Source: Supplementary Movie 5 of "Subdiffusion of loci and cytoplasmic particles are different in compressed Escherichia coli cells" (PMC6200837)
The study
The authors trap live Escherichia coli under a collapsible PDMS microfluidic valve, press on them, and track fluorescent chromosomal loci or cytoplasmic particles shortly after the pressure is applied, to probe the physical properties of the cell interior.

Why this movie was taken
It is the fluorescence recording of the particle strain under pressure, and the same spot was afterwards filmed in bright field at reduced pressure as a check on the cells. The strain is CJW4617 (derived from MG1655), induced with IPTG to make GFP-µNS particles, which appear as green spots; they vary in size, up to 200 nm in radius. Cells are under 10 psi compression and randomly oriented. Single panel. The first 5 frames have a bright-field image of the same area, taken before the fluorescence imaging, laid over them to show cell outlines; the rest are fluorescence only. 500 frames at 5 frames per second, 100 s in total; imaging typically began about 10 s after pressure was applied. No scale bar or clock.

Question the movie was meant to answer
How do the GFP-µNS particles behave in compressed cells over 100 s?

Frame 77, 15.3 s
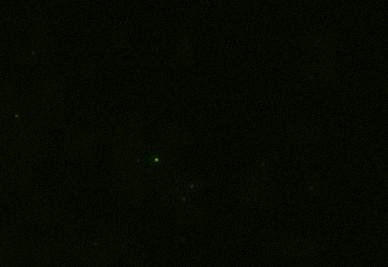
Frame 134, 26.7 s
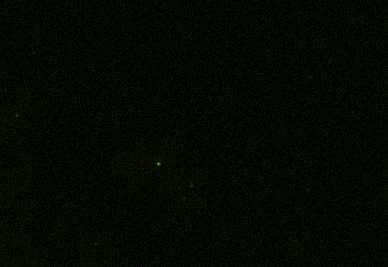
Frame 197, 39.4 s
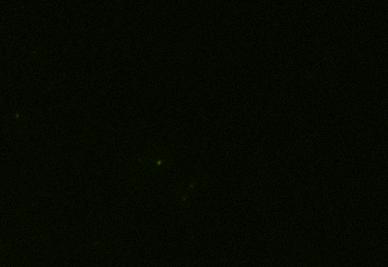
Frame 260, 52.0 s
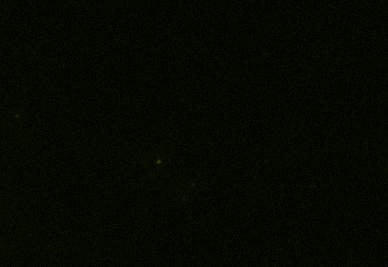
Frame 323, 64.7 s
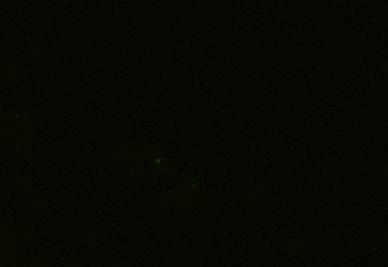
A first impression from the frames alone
A large polar particle shuttles out and back across the polar cap while a particle at another cell's pole stays fixed. Frames: the particle is nearly still for about 15 s. It moves outward mostly between about 19 and 23 s, creeps back by about 60 s, goes out again by about 75 s, and returns after 86 s to slightly beyond its starting side. The path is mainly transverse to the cell. The left-hand polar particle moves far less, so stage drift does not explain it. Known: in uncompressed E. coli, large particles are partly caged and the nucleoid keeps aggregates at poles. Inference: the inward path may be closed by the nucleoid, and possibly narrowed by flattening, while the lateral path around the cap stays open, giving a quasi-two-dimensional polar pocket. Two excursions do not make a period, but slow polar processes such as Min-protein cycling could also push cargo and deserve exclusion. Rocking of this one cell remains the main rival.

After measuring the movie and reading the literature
Particle slides along inside of cell's end
In one squeezed E. coli cell, one bright particle slid about half a micrometre along the curved edge of the cell's end and back, twice in 100 seconds; the cell end probably guides it, but what moves it is not known.

What cannot be tested comes first. The movie has no nucleoid or membrane label, no live cell outline and no uncompressed counterpart. So the nucleoid as an inner wall, and flattening as a cause, remain inference. The count is one particle of eight tracked, in one cell of one movie.

The observation itself holds. The brightest GFP-uNS particle, at the free end of a cell in the central cluster, stays put for about 15 s, slides 4-5 px between about 17 and 28 s, returns by about 60 s, goes out by about 75 s and is back by 90 s, ending slightly past its start. Noise is 0.1-0.2 px. The four other well-tracked particles make no such repeated legs; three dim ones, two with several apparent legs, are too noisy to judge. Shared drift does not reverse. The field refocuses at frames 438-451, overlapping the last return, but that return began earlier and no other spot jumped.

The shape is informative. The track is an arc of radius 3.6-3.9 px, lying on the inner edge of the pole in bright field, with a spread of 0.26 um along it and 0.045 um across (pixel size inferred). 'Mainly transverse' is therefore better put as 'along the polar cap'. A cell swinging in the plane should draw a flatter arc, which fits worse, and later bright field shows the cell end moving with the common drift. That film is later and at lower pressure; cell movement keeps about 20%.

What moves the particle is open. For passive motion: its MSD at 0.2-1 s equals the paper's 10 psi average, and a Brownian walker on an arc makes this many legs in 19% of runs. Against: the exponent over 1-10 s is 1.2-1.3, where the paper's average is 0.72 (Fig 3); no run of 250 in any of four simple Brownian models reached it, and arc models gave P 0.003-0.046. The 10 s MSD is 2.6 times the average. Uneven, hopping diffusion was not modelled, and the particle was picked after the fact. Step correlations are weak, two trips set no period, and nothing supports Min.

I favour uneven diffusion in a polar pocket (about 55%), a known situation: aggregates in uncompressed E. coli are held between pole membrane and nucleoid (PMC3636022). New is only this single thin-arc track under compression. The source paper plots curved tracks without outlines (Supp Fig 1) and does not discuss it.

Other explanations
1. Movement or deformation of this cell (rocking, rolling), about 20%. For: smooth persistent motion; cluster cells shifted 1-3 px locally between the bright-field images; a faint spot near (141, 160) shared y movement, r = 0.47, n = 25 bins, but jumps over 1 px and may be in a neighbour. Against: swing arcs of R 12 or 24 px fit worse (0.45, 0.49 vs 0.31 px); in movie 6 this cell end follows the common drift to within a few tenths of a px, but that is ~5 psi, later, and every 39 s. Not excluded.
2. Persistent or driven motion along the pole (ATP-dependent forcing, flow, Min), about 20%. For: exponent above 1, above every passive model run in a check. Against: step correlations at 1-8 s are -0.01 to 0.15; two trips set no period; Min sweeping is shown in vitro for membrane-bound proteins while the soluble control did not respond.
3. Drift, focus or codec artefact, below 5%: not shared by other spots.

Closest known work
Nearest, opened: PMC3636022. Protein aggregates in uncompressed E. coli diffuse passively, limited by the membrane across the cell (~750 nm) and by nucleoid-free polar space along it (~650 nm). Same: polar pocket. Left as new: one particle, under compression, on a thin arc with exponent above 1.
PMC6200837 (source, opened): same strain and pressure; ensemble and sample tracks.
PMC8146307 (opened, passages): simulated particles in compressed cells; no polar arc in passages read.
PMC6158289 (opened, passages): MinDE moves membrane proteins in vitro.
PMC13707461 (opened, passages): review; assemblies over 50 nm excluded from nucleoid.
Abstract only: PMC4123723, PMC5966378, PMC4873973. The original GFP-uNS paper (source ref. 1) was not found in the collection, so prior polar tracks there are unchecked.

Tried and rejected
Drift and focus as causes. In-plane swing at R 12-24 px: worse fit, not excluded. A period: 43% of power at ~49 s is just two cycles in the record. Faint spot as rotation marker: too noisy. Supp Fig 1a as this track: time order differs. Range test in a check invalid (model arc shorter than the observed range); redone in a check, range unremarkable (P 0.1-0.45). Simple Brownian motion in four 2D geometries: does not reproduce exponent plus arc.

